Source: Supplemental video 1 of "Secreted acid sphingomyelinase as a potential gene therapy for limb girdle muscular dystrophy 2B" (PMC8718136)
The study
The authors ask how the secreted enzyme human acid sphingomyelinase (hASM) acts on plasma membrane repair in muscle cells lacking dysferlin. They test its effects on several membrane-trafficking routes in cultured myoblasts, and also test it in patient cells and mice.

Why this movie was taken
It appears to belong to the caveolar endocytosis assay. The file has no descriptive caption; the match rests on the punctate signal and the frame rate of about one per second. C2C12 mouse myoblasts express caveolin-1 tagged with mRFP, shown in greyscale; bright puncta mark caveolae. Confocal imaging is at the bottom of the cell, where the membrane meets the coverslip, with a 60x objective. It is unclear whether this cell is untreated or receives 6 U/L purified hASM; in the treated example of the paper's figure, hASM was added at 60 s. Single panel; printed clock from about 23 s to 3 min 8 s; scale bar 10 µm.

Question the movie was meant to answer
How do individual caveolin-1 puncta at the cell's bottom membrane behave over a few minutes, and, if hASM is added, does this change?

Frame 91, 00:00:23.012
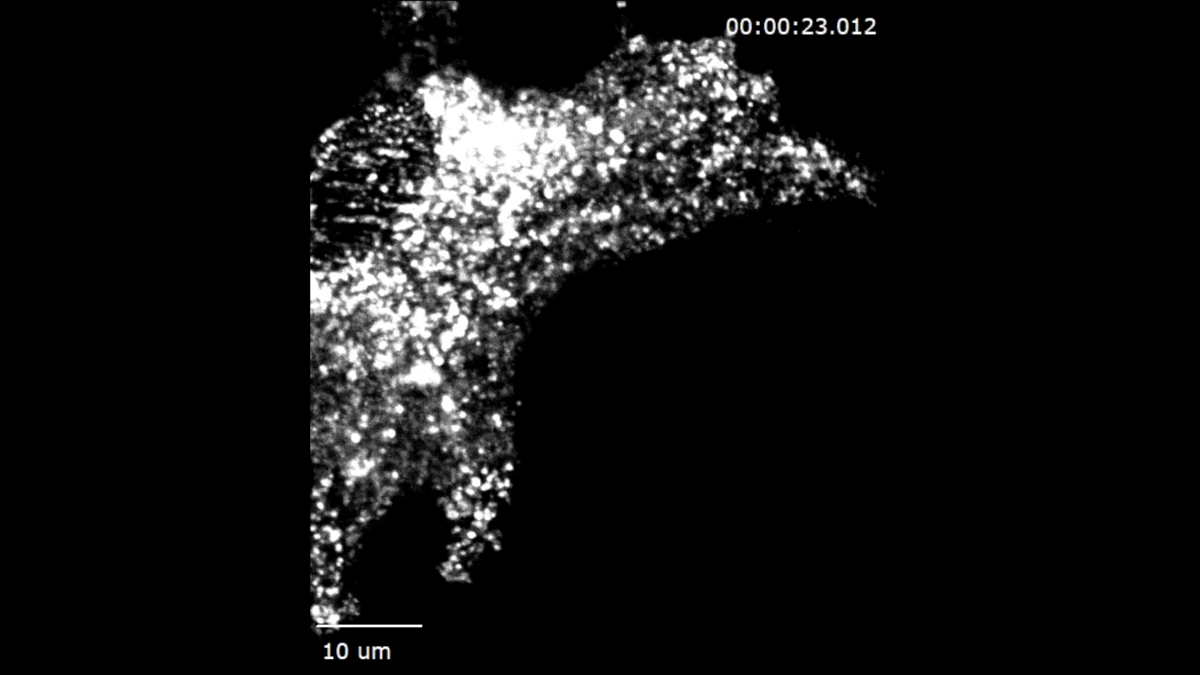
This untreated C2C12 myoblast carries caveolin-1-mRFP, so the signal reports where caveolin is, and individual puncta on the basal membrane probably mark caveolae or small clusters of them. The movie's title card names the cell as untreated, so it shows baseline caveolin behaviour without added enzyme. From other work, caveolae are flask-shaped pits 60-80 nm wide, built from caveolin oligomers and cavin coats on cholesterol- and sphingolipid-rich membrane. Most stay anchored; they can flatten to buffer tension, or pinch off and carry membrane inward. Sphingomyelinase cleaves outer-leaflet sphingomyelin to ceramide, which favours inward budding; in wounded or sphingomyelinase-treated cells, caveolar vesicles enter within about 30 s, even without dynamin [PMC3776555]. That uptake is what supplied hASM is meant to boost in dysferlin-deficient muscle, and this cell is the comparison.

At 23 s the cell holds a dense caveolin population across its body and out into its tapering processes. The saturated mass beside the dark oval is probably caveolin in Golgi and endosomes around the nucleus, caught within the optical section. The oval is probably the nucleus, with rows of caveolin on the membrane beneath it, perhaps aligned along actin fibres. The separated puncta in the thin processes are the best place to follow single structures; one frame cannot tell docked caveolae from moving vesicles.

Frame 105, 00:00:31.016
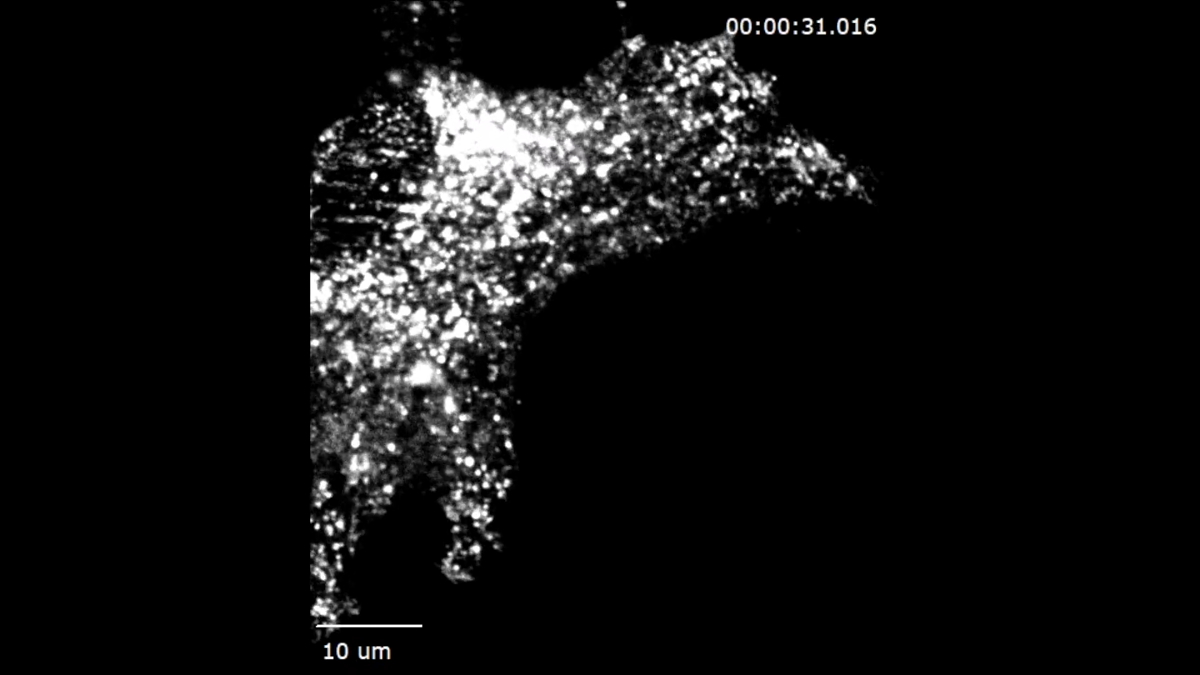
The untreated myoblast is already reshuffling part of its caveolin while its overall shape and caveolin layout hold steady, so this is constitutive trafficking. Just outward of the perinuclear mass, large caveolin puncta change shape, position and spacing within one to two seconds. Of the pair that stood out at 23 s, the inner member stretches and breaks up almost at once, whereas the outer one stays within about 1 µm and elongates by 29-31 s, as if it were a dividing endosome or two stacked vesicles sliding apart. That is livelier than anchored caveolae usually are in other cells. Many of these puncta approach 1 µm, far larger than one caveola, so some are probably caveolin-positive endosomes or vesicle clusters just above the membrane, moving on microtubules or on actin; in U2OS cells, caveolin-1 vesicles run along actin filaments and then dwell [PMC8800513].

By contrast, the rows beneath the nucleus and the compact cluster in the lower cell body stay put, as expected for membrane-anchored or tethered caveolin. The cell body and arm dim by roughly 10-20% over these eight seconds, which could be bleaching or focus drift, so it is not evidence of net internalisation. In such a crowded field, a lost punctum may have moved, merged or left the optical section.

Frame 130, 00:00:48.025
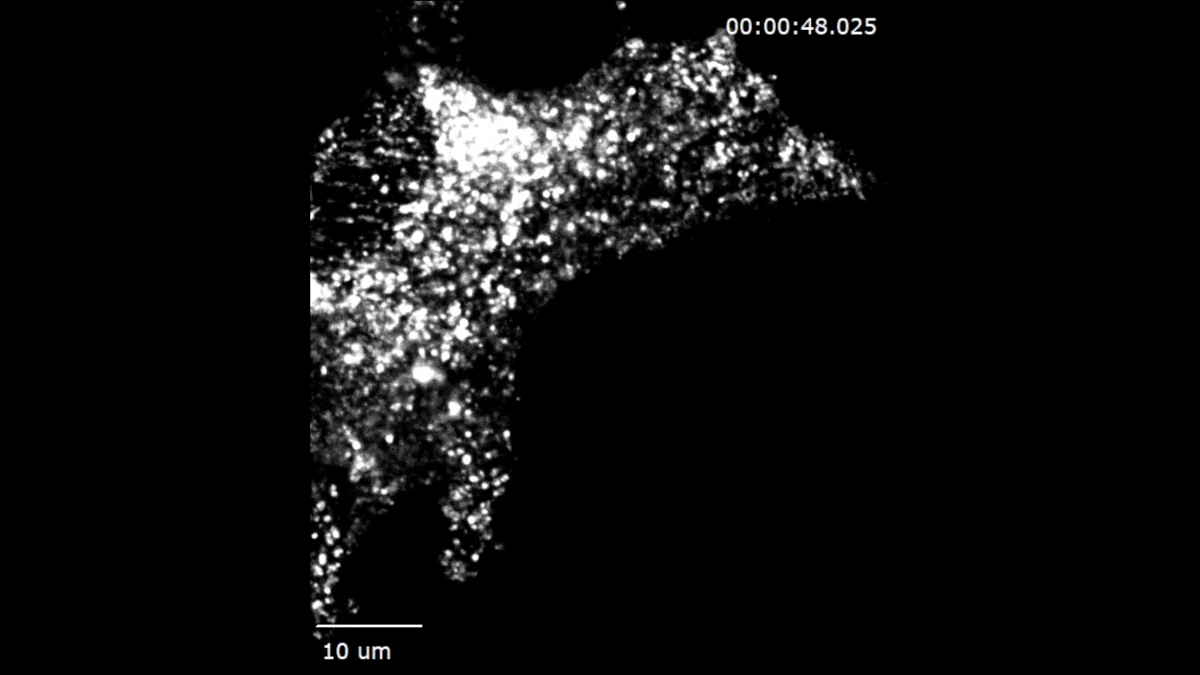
The untreated myoblast keeps its caveolin in a steady pattern while individual carriers keep moving. Some large caveolin structures pause: two neighbouring puncta just outward of the perinuclear mass resolve from the elongated carrier there by 33-34 s and can be matched to 48 s, drifting only from about 1.3 to 1.7 µm apart, as if docked or tethered. The elongated cluster below that mass also holds its place. Around them, other puncta regroup or vanish within a few seconds, including the prominent pair nearer the arm's lower edge at 31 s. So mobile and near-stationary caveolin share the same region, which refines the earlier picture of general reshuffling there; the mobile fraction is probably endosomal.

The arm and lower cell body show less haze between puncta, which could reflect bleaching or a focus shift as easily as loss of surface caveolin. With much of the perinuclear store saturated, its brightness is a poor guide to caveolin arriving there.

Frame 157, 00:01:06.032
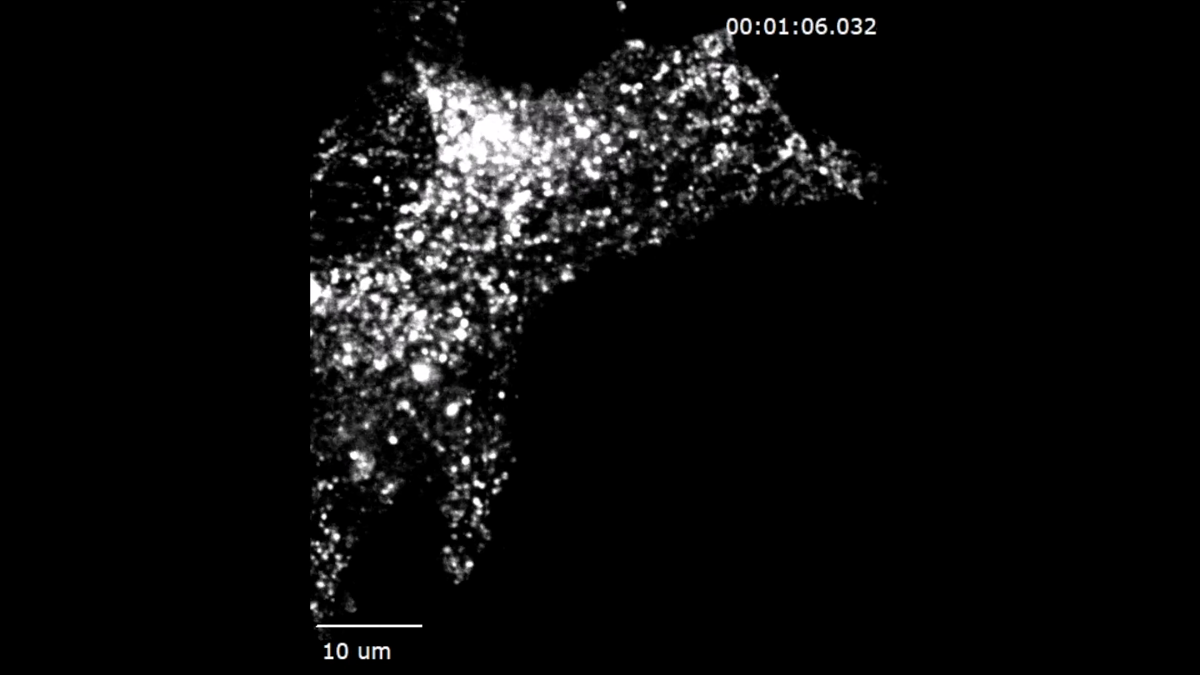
The untreated myoblast keeps its large, mobile carriers outward of the perinuclear store regrouping at much the same pace as before. Both members of the paired carriers can still be followed: the outer one barely moves, while the inner one creeps toward the store, widening the gap from about 1.7 to 2.6 µm by 1:06. A pause that has lasted about half a minute is thus easing by slow separation, as expected if each carrier is tethered independently. The elongated cluster below the store and the compact cluster in the lower body remain tethered.

Caveolin signal thins gradually in the thin lower processes, the rows beneath the nucleus and the saturated store. Because no enzyme is present and the loss affects so many compartments, bleaching or focus drift explains it at least as well as constitutive endocytosis.

Near the arm's outer edge, some caveolin now outlines a ring around a gap roughly 2 µm wide, far larger than a caveola; both sides are visible by about 54 s and hold through 1:06. It may mark a large endosome, a membrane fold or a membrane patch without caveolae, or simply neighbouring puncta.

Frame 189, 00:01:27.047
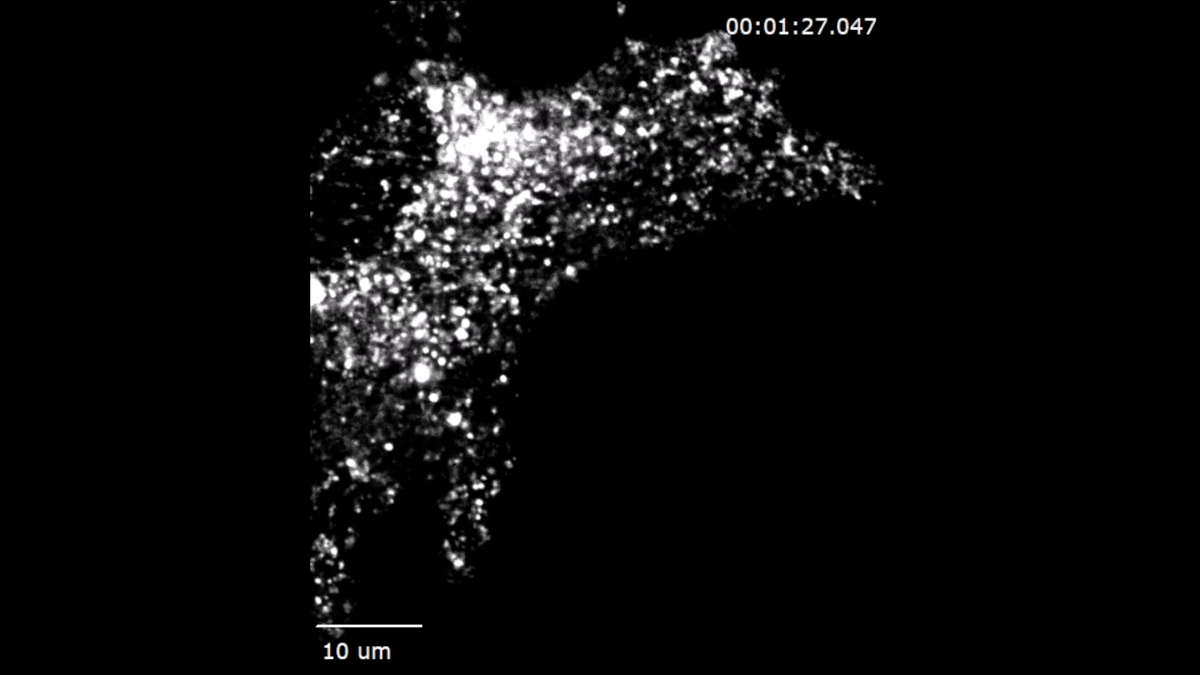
The untreated myoblast remodels one caveolin-rich membrane while the rest of its traffic continues at a similar pace. The elongated cluster below the perinuclear store keeps its position, but its upper part changes from a lumpy row into a smooth, curved band 3-4 µm long by about 80 s, with a faint extension into the arm by 84-87 s, while its lower part thins into separate puncta. Earlier I called it simply tethered; it is better described as anchored but changing shape. It is probably a caveolin-positive tubular endosome or a membrane fold being drawn out, perhaps along cytoskeletal tracks, although closely packed vesicles could look the same.

The ring near the arm's outer edge keeps its outline until about 1:14 and opens by 1:22, so it lasted some twenty seconds, longer than the nearby carriers hold a grouping but too briefly for a stable organelle in this section. The compact cluster in the lower body stays put, while a large punctum just below it shifts by about 1 µm, slow enough for intermittent transport or local drift.

Caveolin continues to thin in the arm and lower processes without a step. With no enzyme added, this sets how much loss bleaching, focus drift and resting endocytosis produce by themselves.

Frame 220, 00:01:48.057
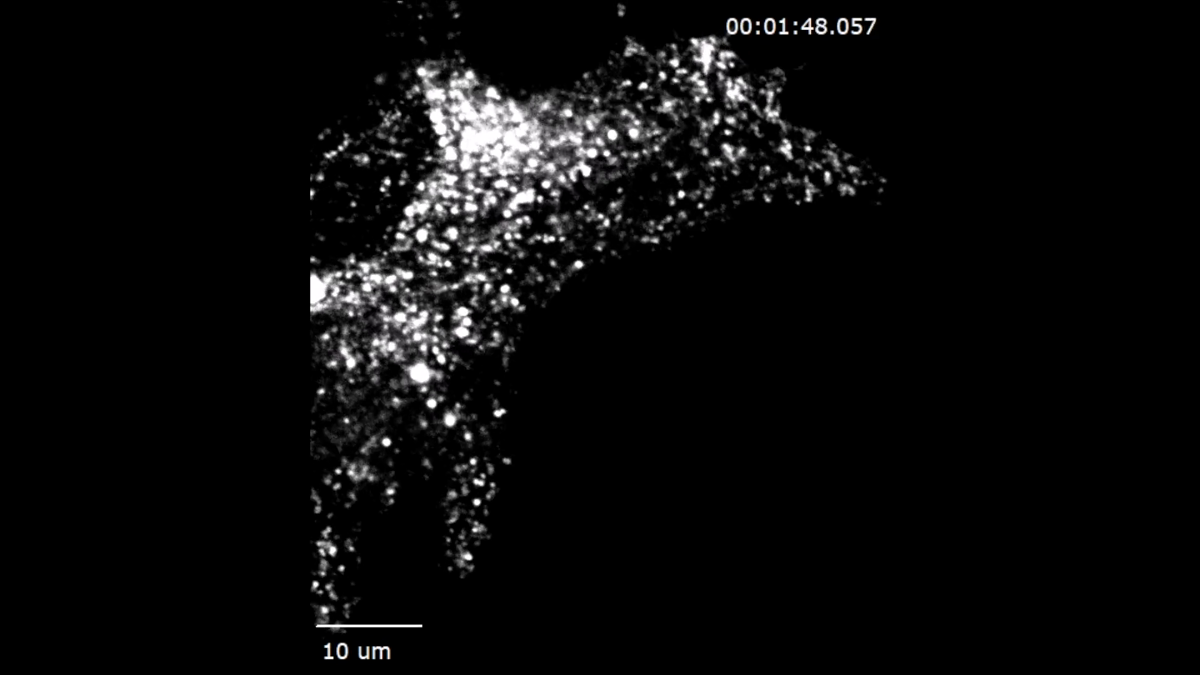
The myoblast shortens the caveolin-rich band it had drawn out below the perinuclear store. The band stays a smooth arc, nearly 4 µm long, until about 98-102 s; then a punctum becomes distinct at each end from about 1:42 and the middle compacts into a straighter rod just under 3 µm long by 1:48, still in the same place. Beading of a caveolin-positive tubule, with fission beginning at its ends, would look like this, but both puncta stay close by, and a membrane fold tilting out of the optical section could look similar.

Just outward of the store, several large carriers pause: a neighbouring pair stays about 2 µm apart from about 98 to 108 s while another beside it creeps toward the store. These pauses again suggest tethering between runs. The row of small puncta just below the band keeps its alignment throughout, as expected for anchored caveolae, whereas a punctum at the cell's concave edge shifts by under 1 µm.

All this happens without added hASM, so pauses, runs and band remodelling belong to the resting cell.

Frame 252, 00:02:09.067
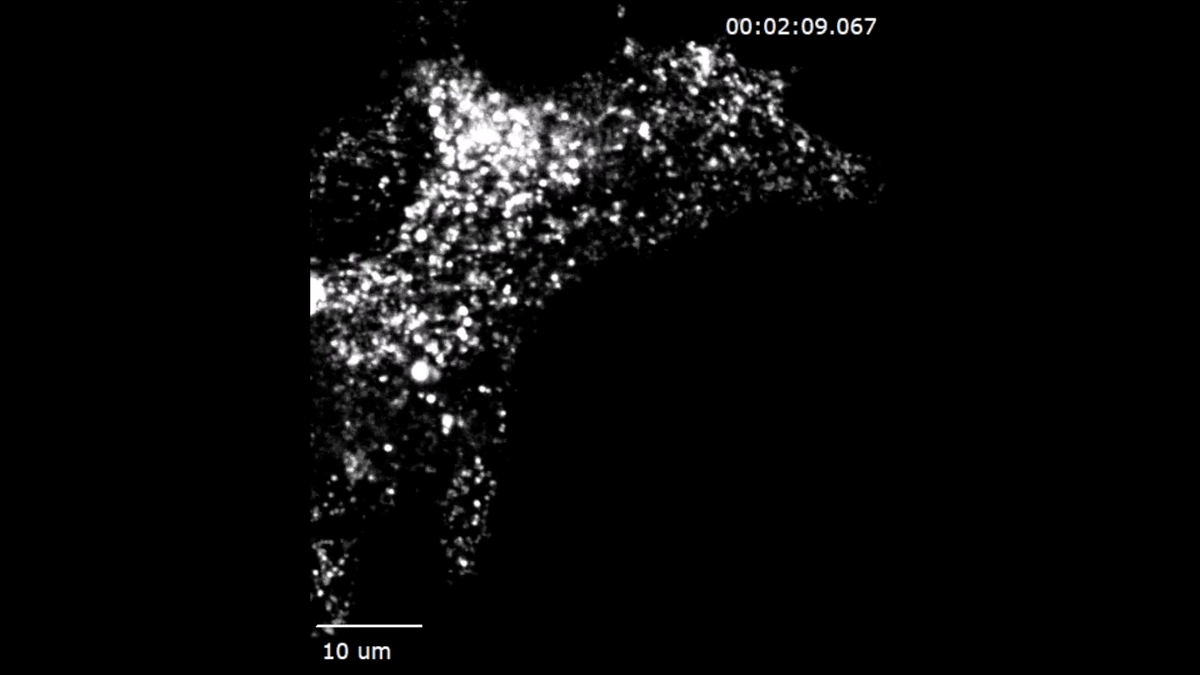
The myoblast brings two large caveolin carriers together. The pair that had paused about 2 µm apart just outward of the perinuclear store closes to about 1.4 µm by 1:58, mainly because the inner carrier moves outward while the outer one stays put, and they touch by 2:00. From 2:02 they appear as one bright, slightly elongated structure, which creeps about 1 µm farther out along the arm. A carrier at the store's edge meanwhile shifts inward by about 1.5 µm. Such opposed, slow movements within a few micrometres fit endosomes on microtubules pulled by kinesin and dynein, or runs along actin, although no motor or track is labelled. The joined pair may have docked or fused; confocal resolution cannot distinguish these.

The band below the store lengthens again from about 1:54 and is a smooth arc of about 3.5 µm by 2:04-2:07, continuous with the punctum that had become distinct at its lower end. That weakens fission as the reason for its earlier shortening; a flexible, beading tubule or fold fits better. The large cluster in the lower body stays put.

Caveolin signal in the middle of the arm becomes sparser, continuing the gradual earlier trend. Resting endocytosis could contribute, but so could bleaching, focus drift and carrier redistribution.

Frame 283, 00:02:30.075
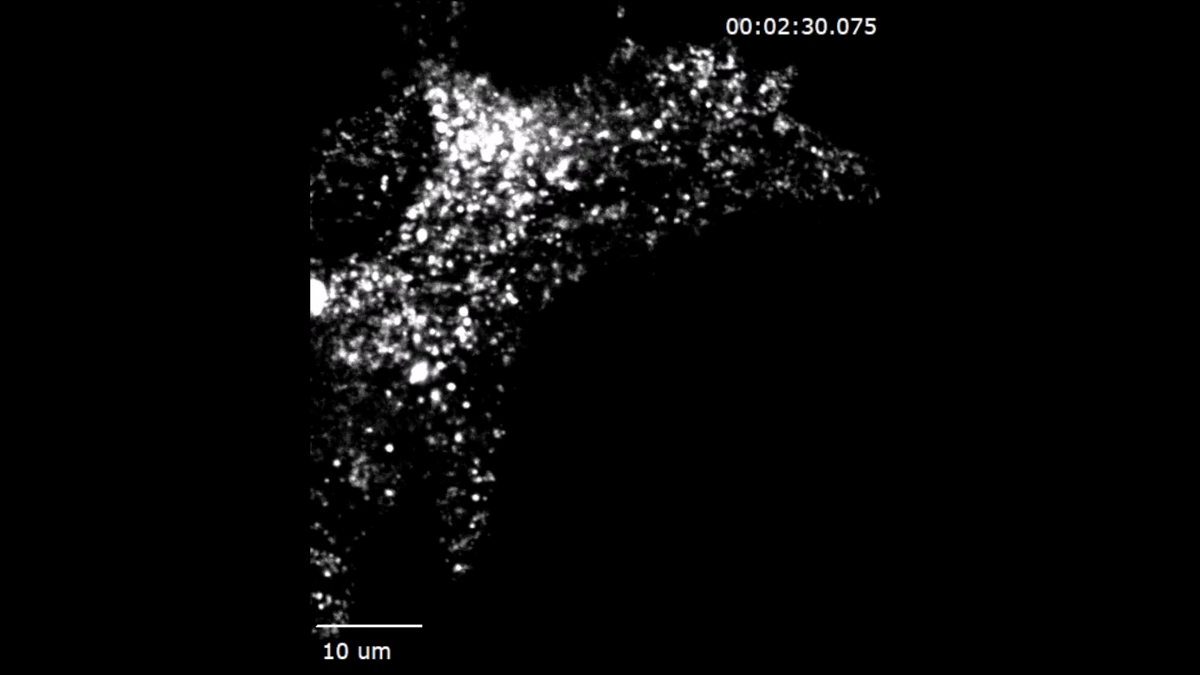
The myoblast separates the two large caveolin carriers it had just brought together outward of the perinuclear store. Two bodies are resolvable again from about 2:13; they hover 1-1.5 µm apart until 2:24, then part to about 2 µm by 2:26 and about 2.4 µm by 2:28. Complete fusion, which I left open earlier, now looks unlikely; brief docking followed by opposed pulling is a better guess, unless a different vesicle entered the optical section.

The band below the store keeps its arc until about 2:16, compacts into a body about 2 µm across with a separate punctum at its lower end by 2:18-2:21, and loosens into puncta by 2:25. Tubule fission or tilting of a fold could do this, so fission is plausible again but unproven. Nearer the store's outer edge, neighbouring carriers gather into a hooked cluster about 3 µm long. The large cluster in the lower body holds its place while changing outline, and the small pair beneath the nucleus barely moves.

Caveolin keeps thinning in the arm and lower processes, more slowly than in the first half-minute, as expected for bleaching; no abrupt loss suggests a burst of uptake in this untreated cell.

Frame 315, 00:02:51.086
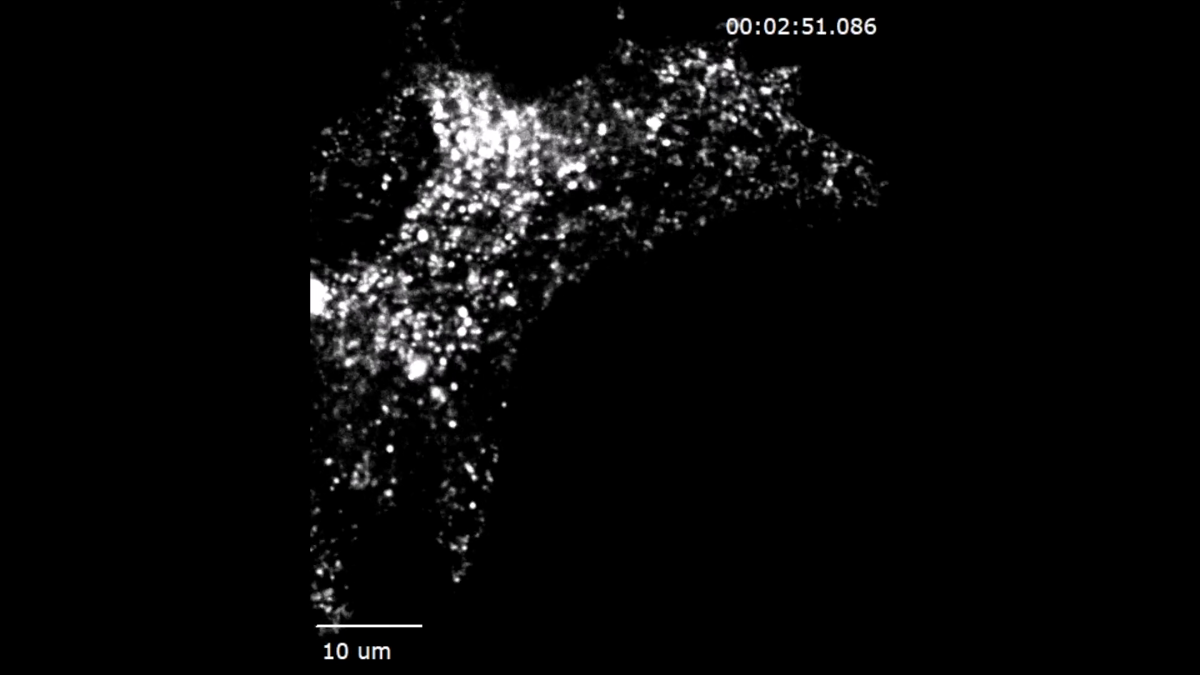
The myoblast brings its two large caveolin carriers together for a second time. They sit 2-2.6 µm apart until 2:35, then the one nearer the perinuclear store reaches its neighbour by 2:37-2:38, forming an elongated body that becomes rounder by 2:48 and stays put through 2:51. Repeated contact and separation favours reversible tethering of endosomes between motor runs. The rounding could mean fusion this time, but stacked vesicles would look the same, and crowding leaves identities uncertain. A third carrier on the store side reverses direction: it moves outward by nearly 2 µm from 2:30 to 2:39, pauses, then returns inward by about 1.3 µm by 2:51. One vesicle switching direction fits opposing motors acting on the same cargo, although no motor is labelled.

The hooked cluster resolves into separate puncta by 2:40 and regroups as a short row by 2:48, so it was more likely a group of vesicles than one tubule. The lower-body cluster and the pair beneath the nucleus remain anchored. Over these minutes without enzyme, the cell's caveolin carriers still cycle as they did at the start, with no abrupt clearance.

